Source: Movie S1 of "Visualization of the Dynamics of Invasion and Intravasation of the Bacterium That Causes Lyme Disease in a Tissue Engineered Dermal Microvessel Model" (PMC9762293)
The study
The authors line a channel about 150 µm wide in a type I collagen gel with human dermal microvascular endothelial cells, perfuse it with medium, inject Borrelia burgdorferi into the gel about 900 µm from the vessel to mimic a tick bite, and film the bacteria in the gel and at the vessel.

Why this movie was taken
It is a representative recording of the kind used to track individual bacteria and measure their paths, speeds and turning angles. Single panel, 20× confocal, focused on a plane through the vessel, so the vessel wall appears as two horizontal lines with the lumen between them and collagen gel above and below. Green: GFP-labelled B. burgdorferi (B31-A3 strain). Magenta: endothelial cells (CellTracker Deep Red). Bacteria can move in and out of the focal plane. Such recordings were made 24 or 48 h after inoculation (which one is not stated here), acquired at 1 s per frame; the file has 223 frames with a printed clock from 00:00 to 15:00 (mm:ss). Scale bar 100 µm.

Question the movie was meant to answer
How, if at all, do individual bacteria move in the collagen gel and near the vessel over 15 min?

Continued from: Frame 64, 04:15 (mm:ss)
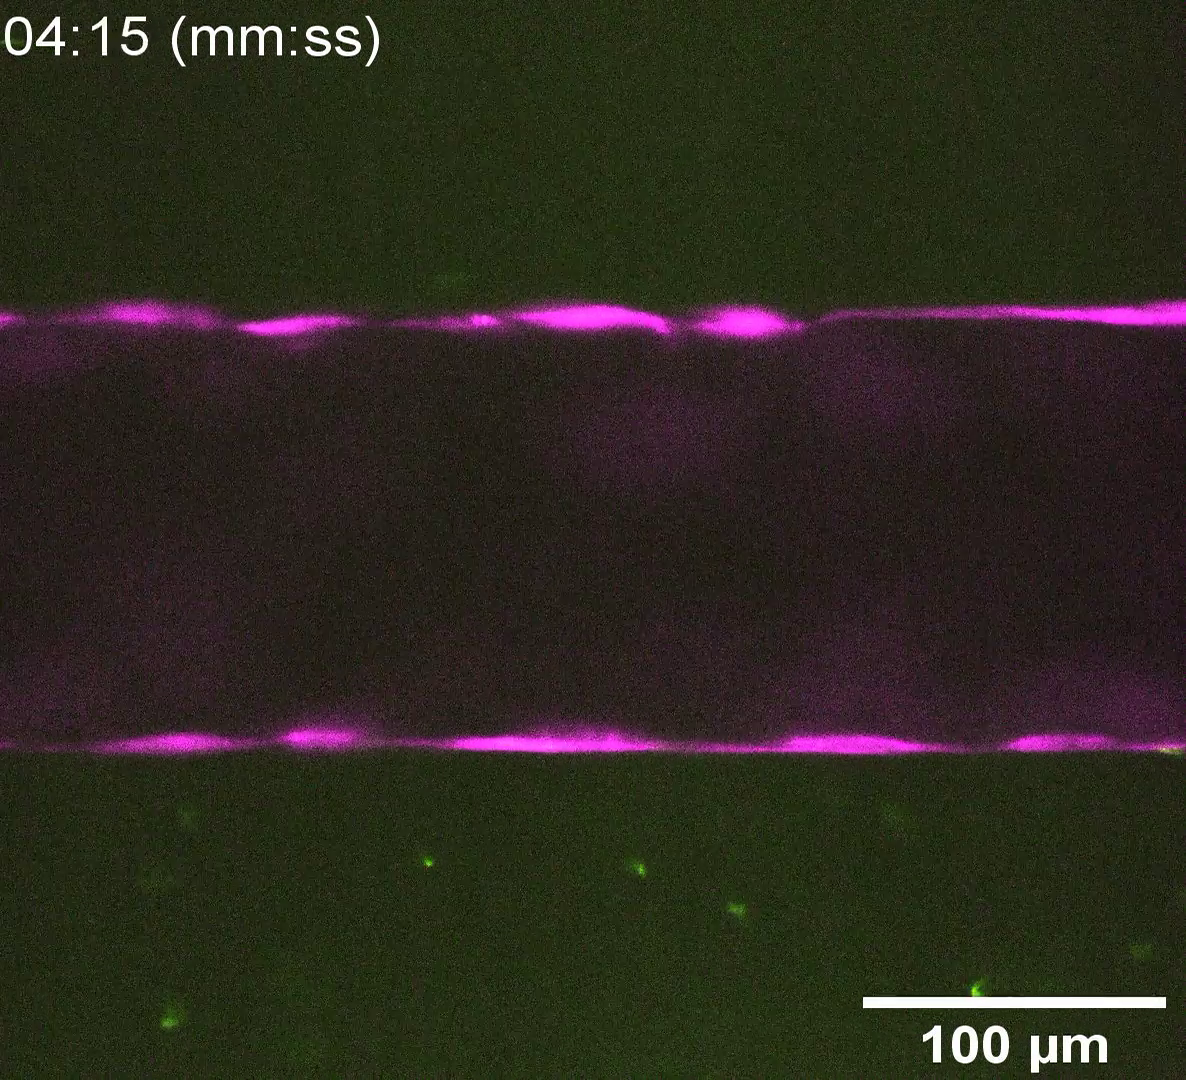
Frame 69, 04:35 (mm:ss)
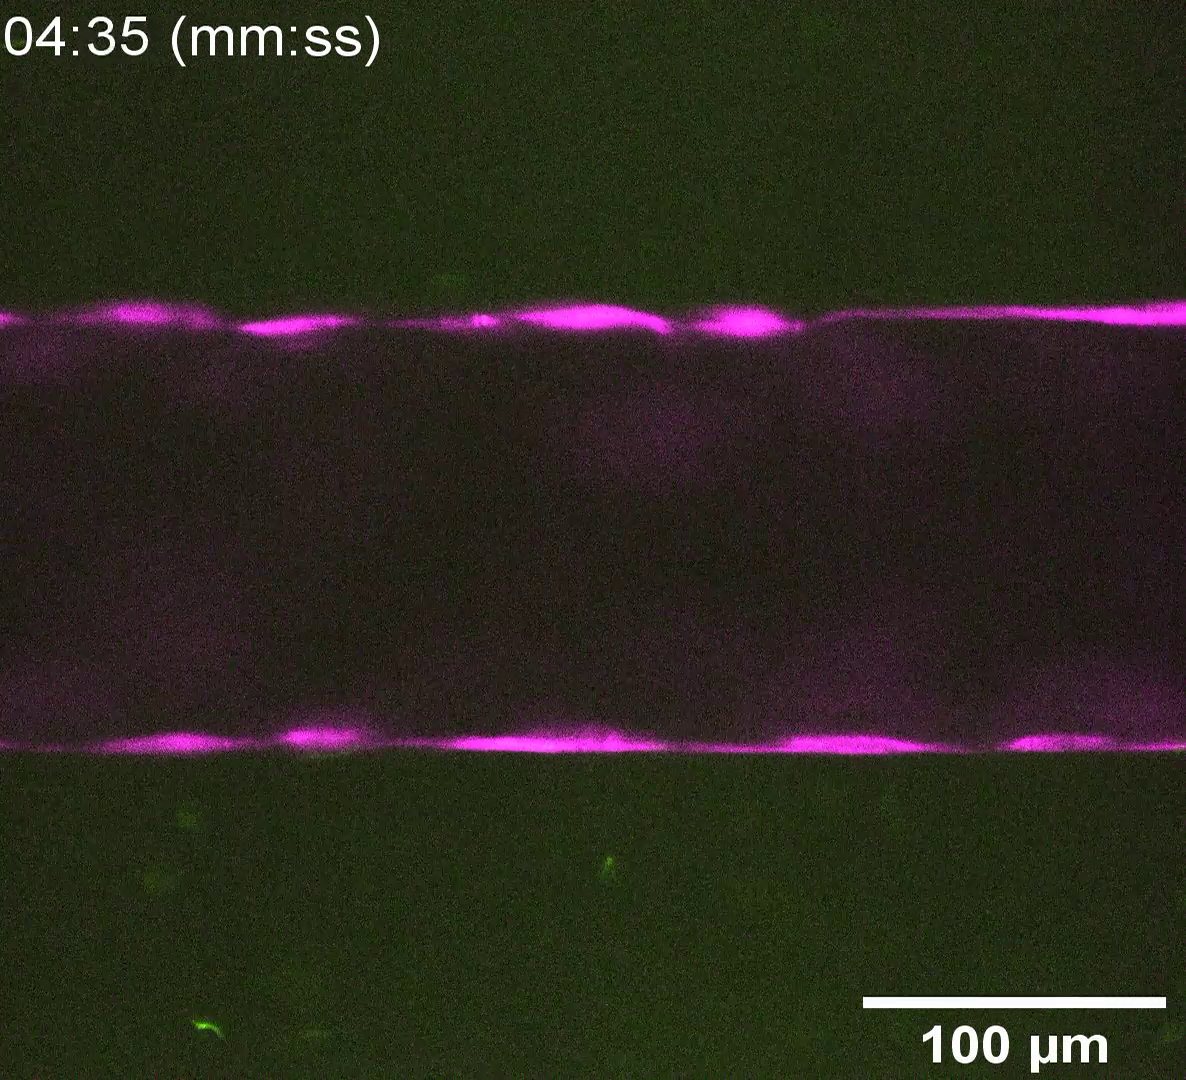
*Borrelia* keep turning within the collagen, so individual paths can backtrack instead of carrying cells steadily to the vessel. About 40 µm from the wall, one spirochete shifts roughly 8 µm along the vessel by 04:27, its body swinging from oblique to nearly perpendicular. A cell about 18 µm back the other way at 04:35 is probably the same one after reversing, at a little over 2 µm/s. A reversal could arise if the motors at both poles switch direction, but a second bacterium entering the plane would look similar.

At the endothelium, two contacts persist. GFP near the field's edge stays on the wall in every view to 04:35, with only its end in the field after 04:25, so that bacterium has not left. Farther along, a faint oblique body keeps one end on an endothelial cell's edge from 04:20 to 04:35, its free end in the gel. Contact of this kind may be tethering, or wedging between cell and matrix.

Deeper in the gel, a compact cell barely moves until 04:20, lies lengthwise along the vessel by 04:25, then bends while creeping roughly 6 µm by 04:35. Much of its flagellar work thus probably goes into flexing or tilting, not travel. The stalled runner left view by 04:20. The two lodged cells remain, and no GFP is visible in the lumen.

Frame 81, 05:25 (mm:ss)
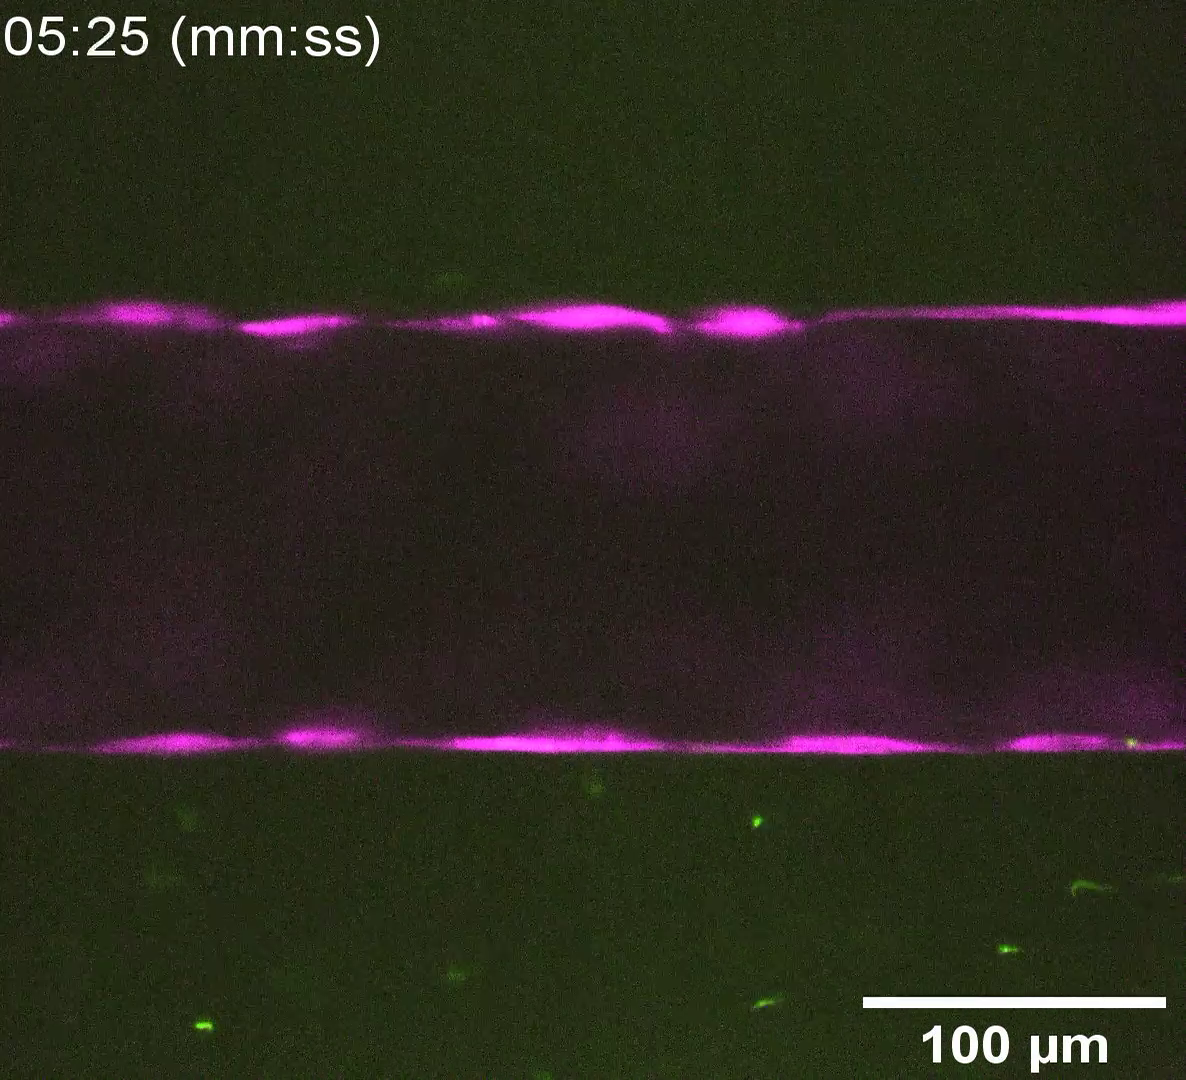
One *Borrelia* stays with the endothelium longer than the earlier brief contacts, but by renewing its hold. More of the bacterium near the field's edge comes into view at 04:45, and its body projects into the gel from 04:50 with one end at the wall. It swings from oblique to nearly perpendicular, is clear of the wall by about 5 µm at 05:11, and touches again at 05:15. By 05:25 its outer body has disappeared and a compact GFP spot overlaps the endothelium about 7 µm farther along. The spot lies toward the inner half of the endothelial band, so the cell may be pushing into the layer rather than lying in the gel; with no GFP in the lumen, crossing is not shown.

A second bacterium reaches a thin stretch between cell bodies by 05:11, stands nearly perpendicular with its tip overlapping it at 05:20, and leaves only faint GFP along the wall at 05:25. A third keeps an oblique hold on another endothelial cell until about 04:57.

Another bacterium, probably the one seen about 40 µm out, nears the vessel, wavers around 25 µm away, then reaches about 13 µm. Deeper in the gel, a curved cell runs along the vessel, then slows to about 1 µm/s while bending. The deep flexing cell makes almost no headway, and the two lodged cells remain.

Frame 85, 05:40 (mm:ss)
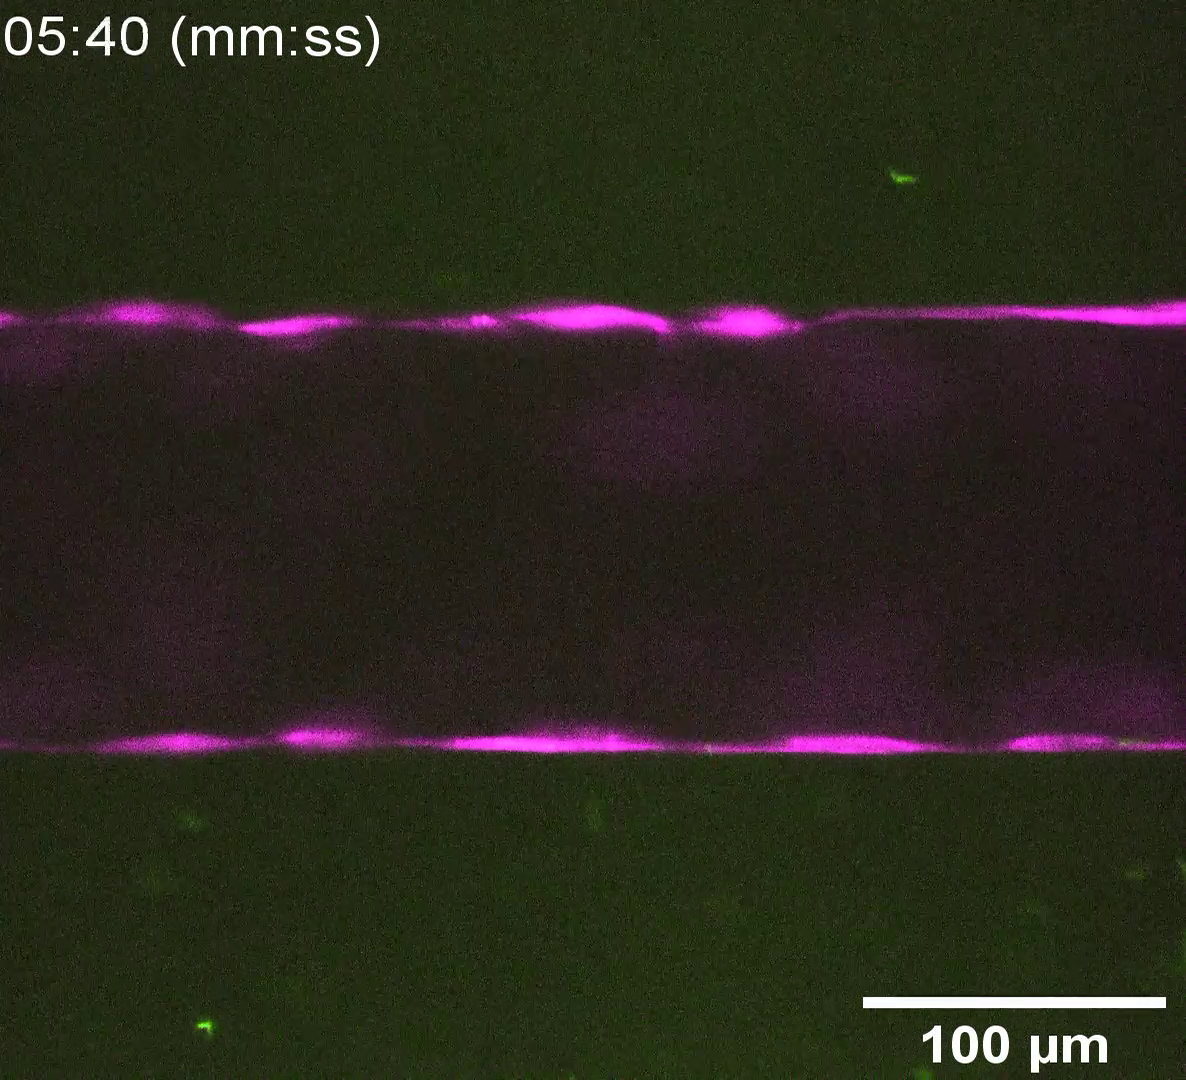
*Borrelia* now engage the endothelium at two places. The GFP spot near the field's edge elongates by 05:31 and stays about 10–15 µm long through 05:40, so a previously end-on cell probably swung round to lie lengthwise. Its GFP is level with the inner half of the thin endothelial layer, over 2 µm inward from where the same stretch was touched from the gel. A sharp signal there suggests a body embedded in or beneath the layer, although overlap in one plane cannot separate the two.

On the thin stretch between two cell bodies, compact GFP appears at 05:31 and stays until 05:40, when it has dimmed. It lies where the perpendicular bacterium stood at 05:20, so it is probably that cell, still in place after about 20 s, seen end-on or with only part of its body in the plane. No GFP is visible in the lumen, so crossing is not shown.

On the sparser side, a spirochete arches, straightens and tilts with little advance until 05:35. It then backs up about 13 µm by 05:40 and drifts away from the vessel, a clearer reversal than before. The deep flexing cell is hooked at 05:31–05:32 and nearly straight by 05:35, almost in place, then is gone from view. The two lodged cells remain.

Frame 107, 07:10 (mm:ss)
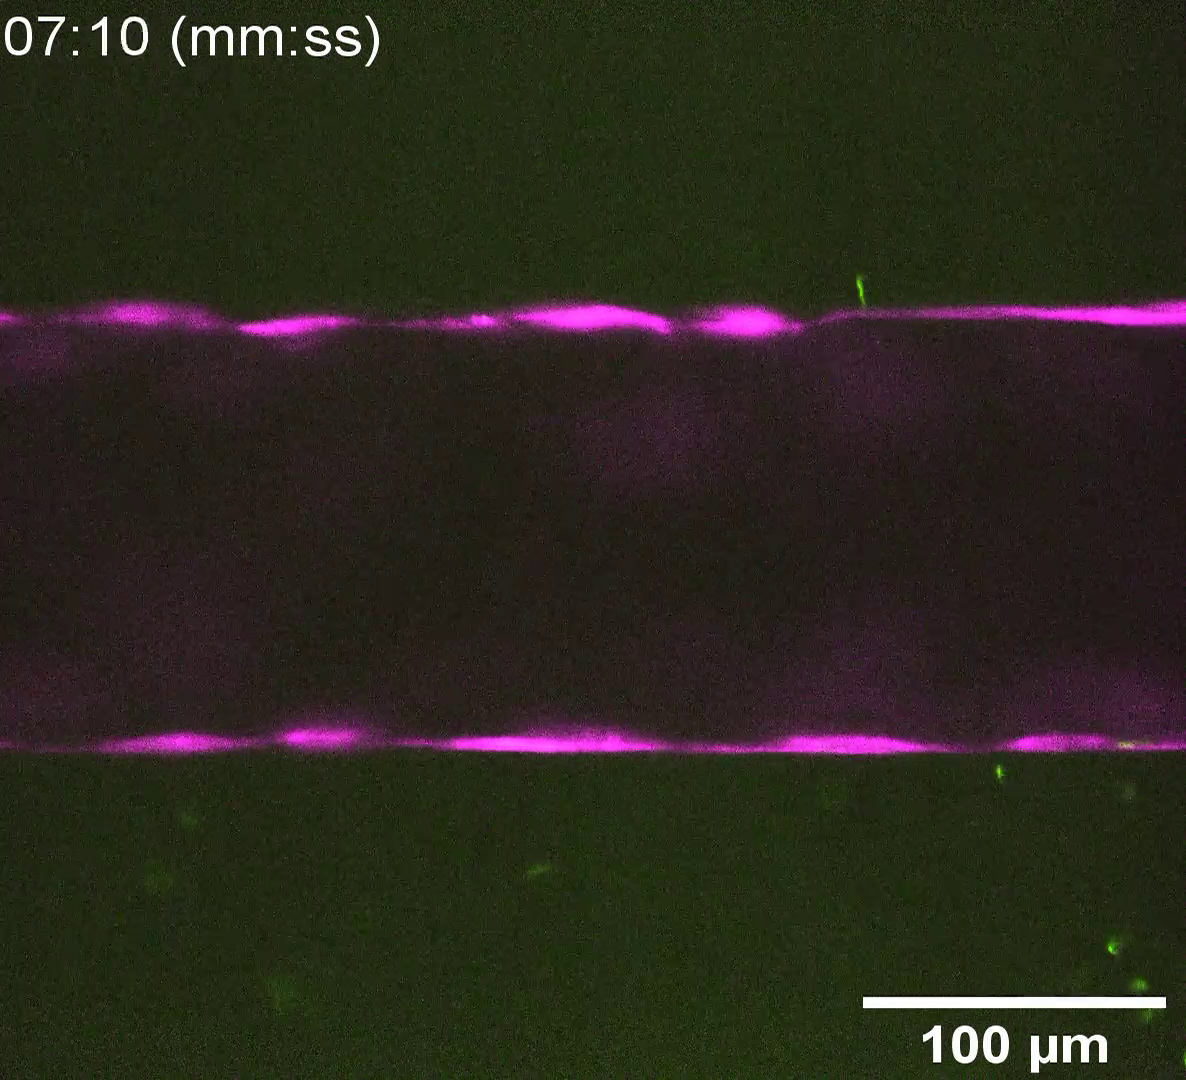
One *Borrelia* now holds stably within or tight against the endothelium, while others switch between running, stalling and release. GFP along the endothelial cell's edge stays within about 1 µm of the same site at nearly every view from 05:40 to 07:10, apart from a brief dimming and shift at 06:15–06:25. It stays level with the endothelial layer, which favours embedding or lodging over a passing collision. In mouse venules, entered from the blood side, most stationary adhesions were likewise embedded in the endothelium (PMC2408724). The bacterium on the thin stretch shifts about 12 µm along the wall by 05:50 and is gone by 05:55, so that contact lasted about 40 s. No lumenal GFP shows crossing.

On the sparser side, a spirochete turns in place until 06:05, swims inward from 48 to 14 µm by 06:20 (over 2 µm/s), then backs off to about 21 µm and fades. One seen 24 µm out at 07:05 stands perpendicular with its tip at the endothelium by 07:10, and is probably the same cell. Also there, a dim bacterium that had sat 10–12 µm from the wall for about three minutes moves off between 05:45 and 05:50, reaching some 45 µm by 06:20: a motile cell had been held.

Across the vessel, a bacterium settles about 40 µm from the wall by 05:55 and only rotates. The two long-lodged cells remain.

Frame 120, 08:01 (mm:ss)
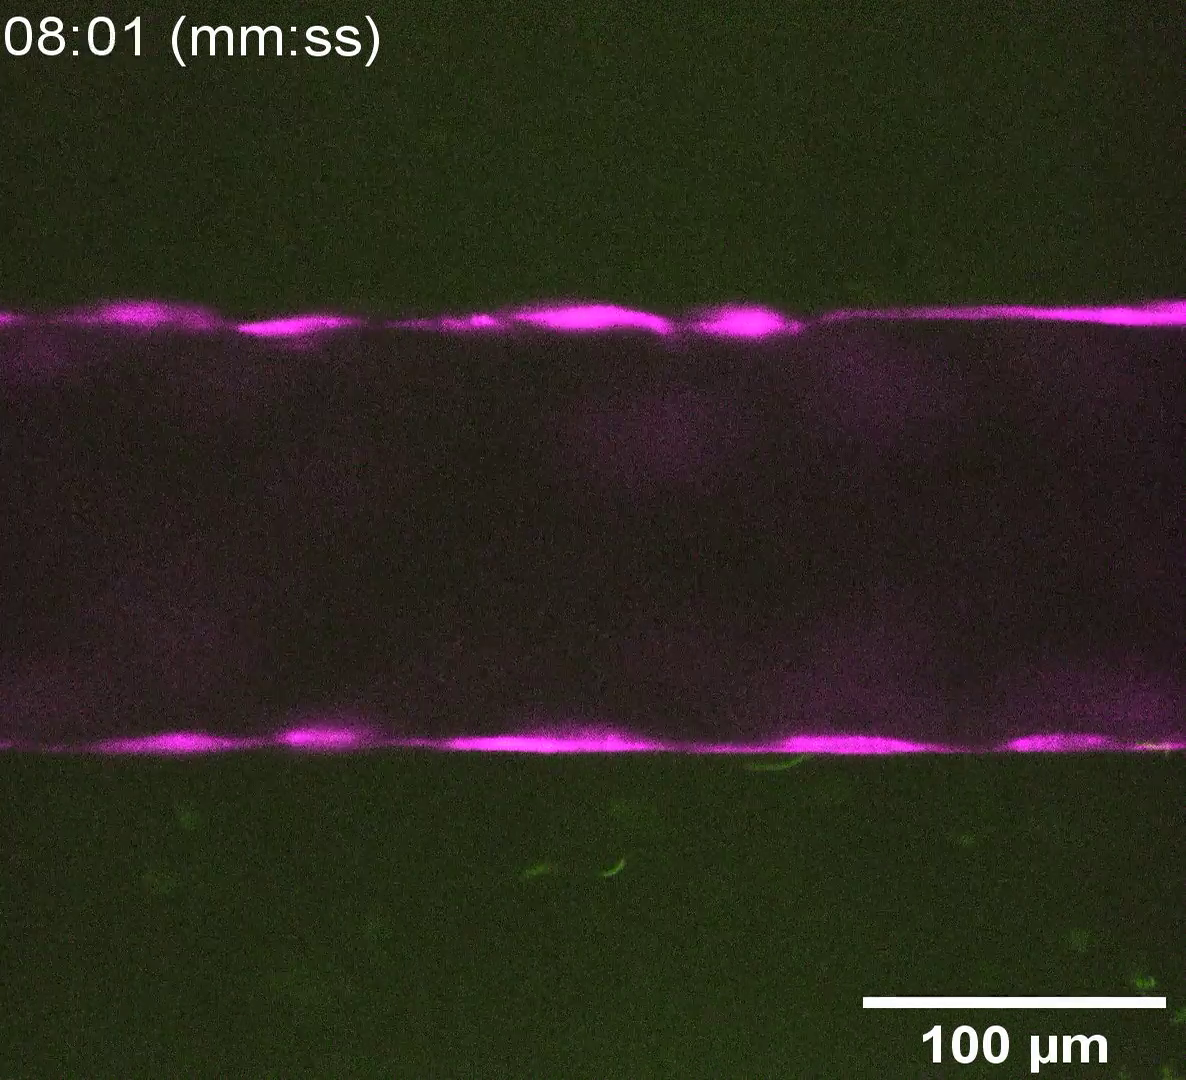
*Borrelia* now hold to the endothelium for tens of seconds at several places, and the longest-held one proves able to come out again. It stays fixed in the endothelial layer until 07:31. At 07:35 one end has swung almost perpendicular into the gel, and by 07:40 the body lies along the wall again, 5–8 µm farther on and with one tip tilted outward. It then keeps that place to 08:01, nearly two and a half minutes after 05:40. The change is thus one abrupt step rather than a slow creep, as if the cell partly withdrew, reoriented and took hold again.

A second bacterium emerges at a neighbouring endothelial cell's tapered edge by 07:20, where faint GFP had overlapped that cell body beforehand. One end stays near the wall while its free body swings from oblique to nearly parallel by 08:01. It may have been working its way out from under the cell.

On the opposite wall, the perpendicular bacterium bends at 07:11, its end already flat on the thin stretch, and lies along it by 07:15. It is compact at 07:31 and faint until 07:45; an oblique blurred body stands there at 07:50–07:52 and has lifted off by 08:00. With no lumenal GFP, crossing is not shown.

In the gel, the long-lodged bacteria and the one trapped 40 µm out remain, while runners come and go.

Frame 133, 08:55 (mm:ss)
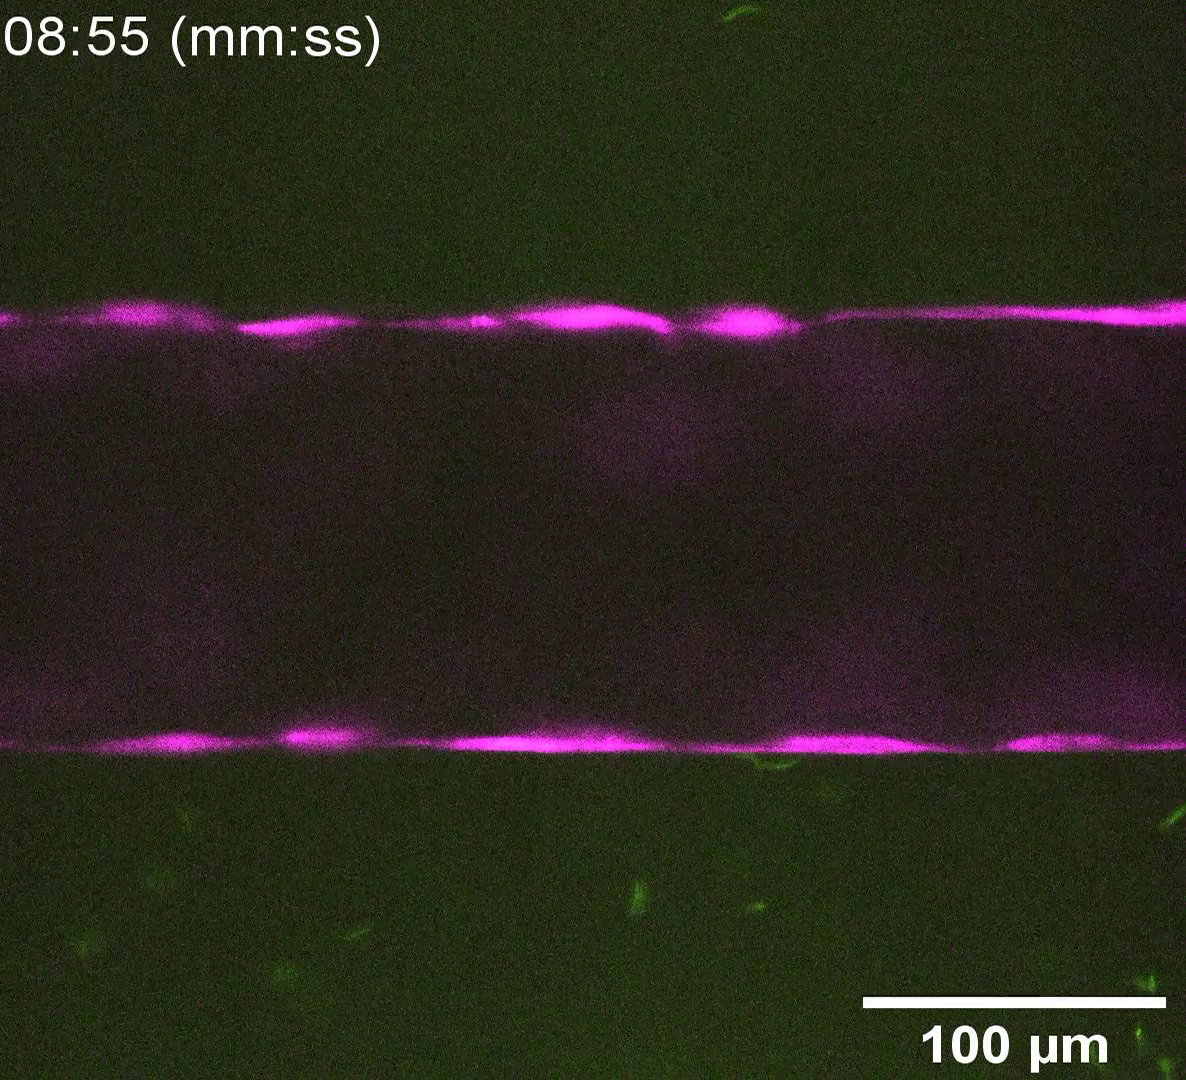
One *Borrelia* stays on the endothelium for at least 90 s, but probably not by a single fixed tether. From 08:01 to 08:20 one end lies against the endothelial cell's tapered edge. By 08:25 the body bows and its opposite end also meets the wall, almost in place, and it keeps this shape to 08:55. Contact at either end, or wedging in matrix beside the wall, fits better than pivoting about one end.

The long-attached bacterium is last on the wall at 08:10. At 08:15 its site is empty and a faint body lies about 5 µm outside the endothelium some 10 µm away, so it probably detached back into the gel rather than crossing. On the opposite wall, a blurred body lies about 5 µm off the thin stretch at 08:05–08:10 and, probably the same cell, holds 7–9 µm out until 08:35. Its tip touches the wall at 08:40, and it has pulled away by 08:45. No lumenal GFP shows crossing.

The bacterium trapped 40 µm out swings nearly perpendicular by 08:31 and has left its site by 08:35. Having stayed there over two and a half minutes, it shows trapping is reversible, perhaps ended by flagella-driven reorientation. The two long-lodged cells remain.

